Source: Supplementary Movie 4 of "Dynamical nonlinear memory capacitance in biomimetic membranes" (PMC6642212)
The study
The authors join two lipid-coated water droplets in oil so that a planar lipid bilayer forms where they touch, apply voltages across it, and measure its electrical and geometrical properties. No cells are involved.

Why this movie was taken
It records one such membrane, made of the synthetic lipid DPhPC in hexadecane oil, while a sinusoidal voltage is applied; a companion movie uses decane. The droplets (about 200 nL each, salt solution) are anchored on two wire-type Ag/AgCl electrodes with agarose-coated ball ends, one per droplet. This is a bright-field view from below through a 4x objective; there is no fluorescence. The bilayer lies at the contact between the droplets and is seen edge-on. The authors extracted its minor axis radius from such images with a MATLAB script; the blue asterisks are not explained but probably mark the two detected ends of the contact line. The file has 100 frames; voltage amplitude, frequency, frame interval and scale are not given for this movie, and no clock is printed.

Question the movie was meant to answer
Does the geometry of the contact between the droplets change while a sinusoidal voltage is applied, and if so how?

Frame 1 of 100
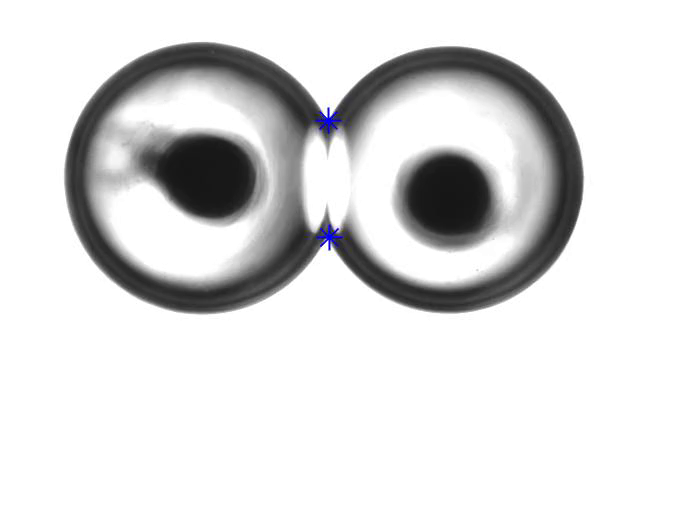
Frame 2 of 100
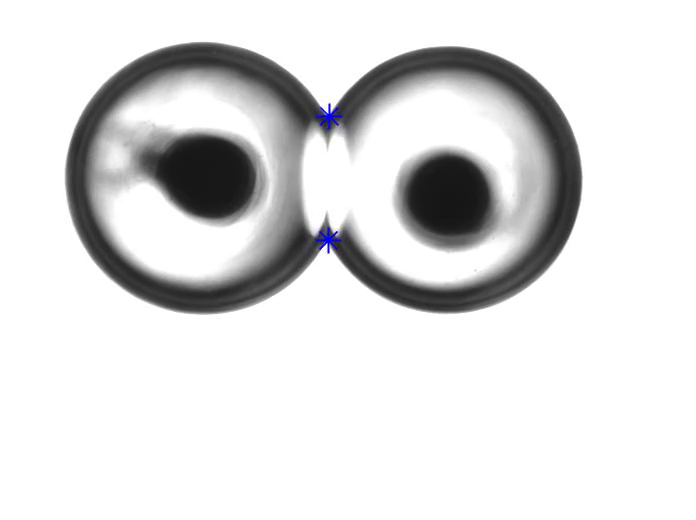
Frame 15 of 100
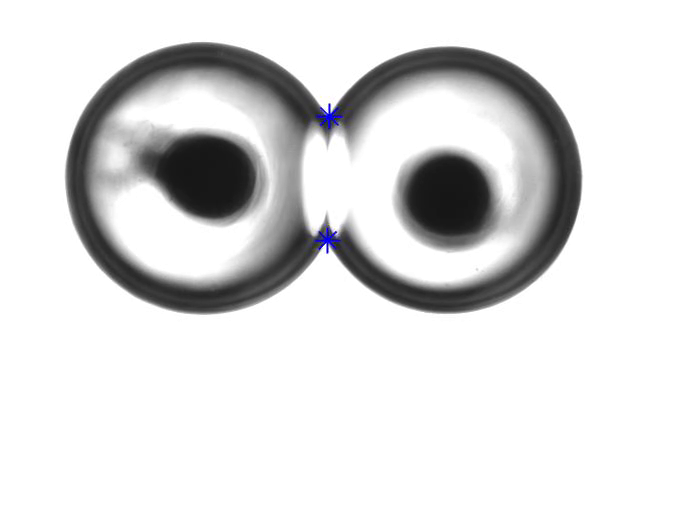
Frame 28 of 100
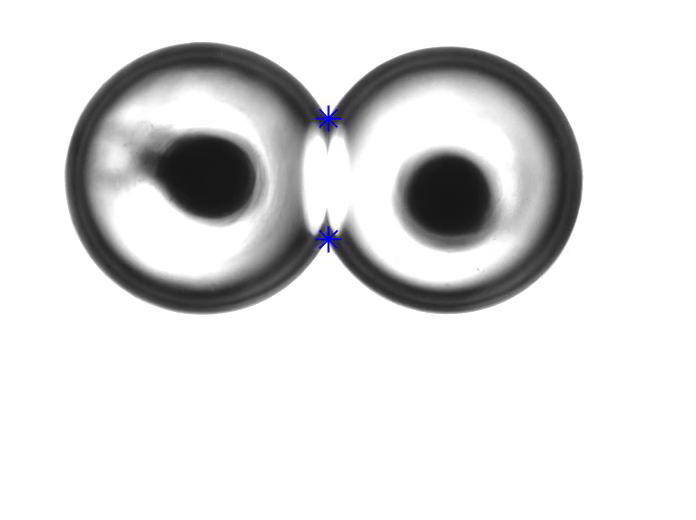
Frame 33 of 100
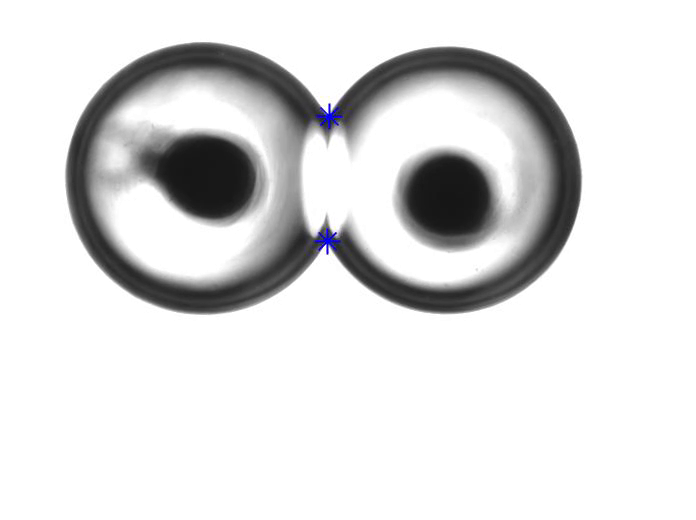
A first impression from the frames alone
After the first widening the rim gives back only about half of what it gained, so later minima sit on a raised floor. Seen: frame 1 is the narrowest state. The contact gains about 6% by frame 2 (image 10), but the next minimum (frames 59-60) and all later ones stay roughly 3% wider than frame 1. Inference: if the rim followed the instantaneous squared voltage, it would return to the starting width whenever voltage crossed zero. A slow rim that averages the squared voltage would instead sit on a raised mean with a ripple. Treating it as one first-order relaxation, a mean rise about twice the ripple's half-height would imply a response time of roughly 4 images and a lag of 2-3 images. This is only a rough estimate from differences of a few pixels. Unfinished spontaneous adhesion or a voltage that never returned to zero could also raise the floor.

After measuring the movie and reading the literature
Pulsating membrane rests wider than it began
In one movie of two touching water droplets under an alternating voltage, the contact widens at once and then pulses without shrinking back to its starting width; the source paper already reports this and explains it by a rim that moves too slowly to follow each voltage zero.

Two water droplets meet at a lipid membrane in oil. Voltage of either sign lowers the membrane's tension, so the contact widens. The first reader saw that under an alternating voltage the contact widens and never returns to its starting width.

In this one recording, that is correct. The file plays images alphabetically; sorting them as a 150-image series gives a smooth trace. Width is 116.4 pixels in image 1, 123.5 at images 10-11, 119.2 at the next minimum and about 120 at later minima. All 6 sampled minima lie above image 1, as do 95 of 95 images from image 10 on. Two measures that do not use the stepped asterisks keep 51% of the first gain; the asterisks keep 39%. Electrodes stay put. The decane movie agrees weakly, from one starting frame.

The cause is not tested by the movie. There is no voltage trace and no switch-off. An instantly responding rim on a settling baseline fits almost as well. The reader's estimate of about 4 images holds only if voltage began about two images before image 1; if it began at image 1, the best response time is about half an image, with a poorer fit. One relaxation alone gives 7-8.5 images, and the floor keeps creeping up.

The paper's other experiments settle most of this. It says that capacitance climbs through a transient to an offset set by the root-mean-square voltage, shows it in Fig. 2, and plots radius in Fig. 6. The hexadecane trace at 0.17 Hz starts at 1.0 and ripples between about 1.02 and 1.07, much like this movie. Its fitted response time, 0.79 s, is about 4 images if this is the same run, which I infer. After a voltage step, hexadecane contact area and capacitance take seconds to rise and come back close to the start. That argues against instant response and against permanent adhesion. Capacitance-voltage loops are open, so there is a lag. A voltage offset is unlikely: late alternation between peaks is 3-4% of the ripple on the cleaner measures, though 8-10% early or on asterisks.

Even the creep is not clearly new: Supplementary Fig. 16 shows the capacitance floor rising over about 10 s at 0.417 Hz, and Supplementary Fig. 17 shows data rising slower than the model. Lasting potentiation in such droplets needs minutes of training and is ascribed to another mechanism. The finding is real, ordinary for this system, and already in the source paper.

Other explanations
1. Rim following voltage instantly on an unfinished adhesion or settling baseline: about 9% as the main cause. For: nearly as good by pixels (doublet length 0.084 vs 0.067 px; wedge 8.94 vs 8.85), so the movie alone cannot exclude it. Against: the paper's steps are slow and repeat from the same baseline; adhesion is said to settle in about 20 s and plateaus in Movie 2; settling would have to coincide with the drive. Resting time before this recording is not known.
2. DC offset in the drive: about 2%. It should make alternate maxima unequal. Half-frequency component 3-4% of the ripple late on doublet length and wedge area, but about 10% early and 8-10% on asterisks; a fitted offset is 0 to 1% of amplitude with no real gain.
3. Electrode movement, detection or ordering artefact: about 1%. Electrode separation is constant within about 0.2 px with no matching trend, and two measures do not use the asterisks.
4. Permanent adhesion or lasting potentiation: about 1% for the main floor; area and capacitance return close to the start after steps. Not tested in this movie.

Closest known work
PMC6642212 (source, opened): nearest. Same system, floor and explanation; the slow creep is also visible in its Supplementary Fig. 16, as capacitance at 0.417 Hz. Nothing is left as new except pixel measurement of this one movie.
PMC9897439 (passages read): DPhPC/hexadecane droplets under repeated 0.01 Hz sine; lasting rise in stored energy after at least 8.3 min of training, attributed to headgroups and charge asymmetry, while short-term changes are reversible area and thickness. Different time and quantity.
PMC6704164 (author correction, opened): axis label in Fig. 3b only.
PMC9861822 (abstract opening only): circuit model of bilayer memcapacitance.

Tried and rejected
Instant response with fixed baseline: rejected (doublet length rms 0.357 px, signal sd 0.75). DC offset: no improvement. Separate rise and decay times: 0.132 px, better than one time, worse than adding slow drift; rise slower than decay on three of four measures. Electrode drift as the cause of the creep: rejected. Decane as 150 images: rejected, trace jumps. Decane asterisks at images 1, 15 and 156: unreliable.

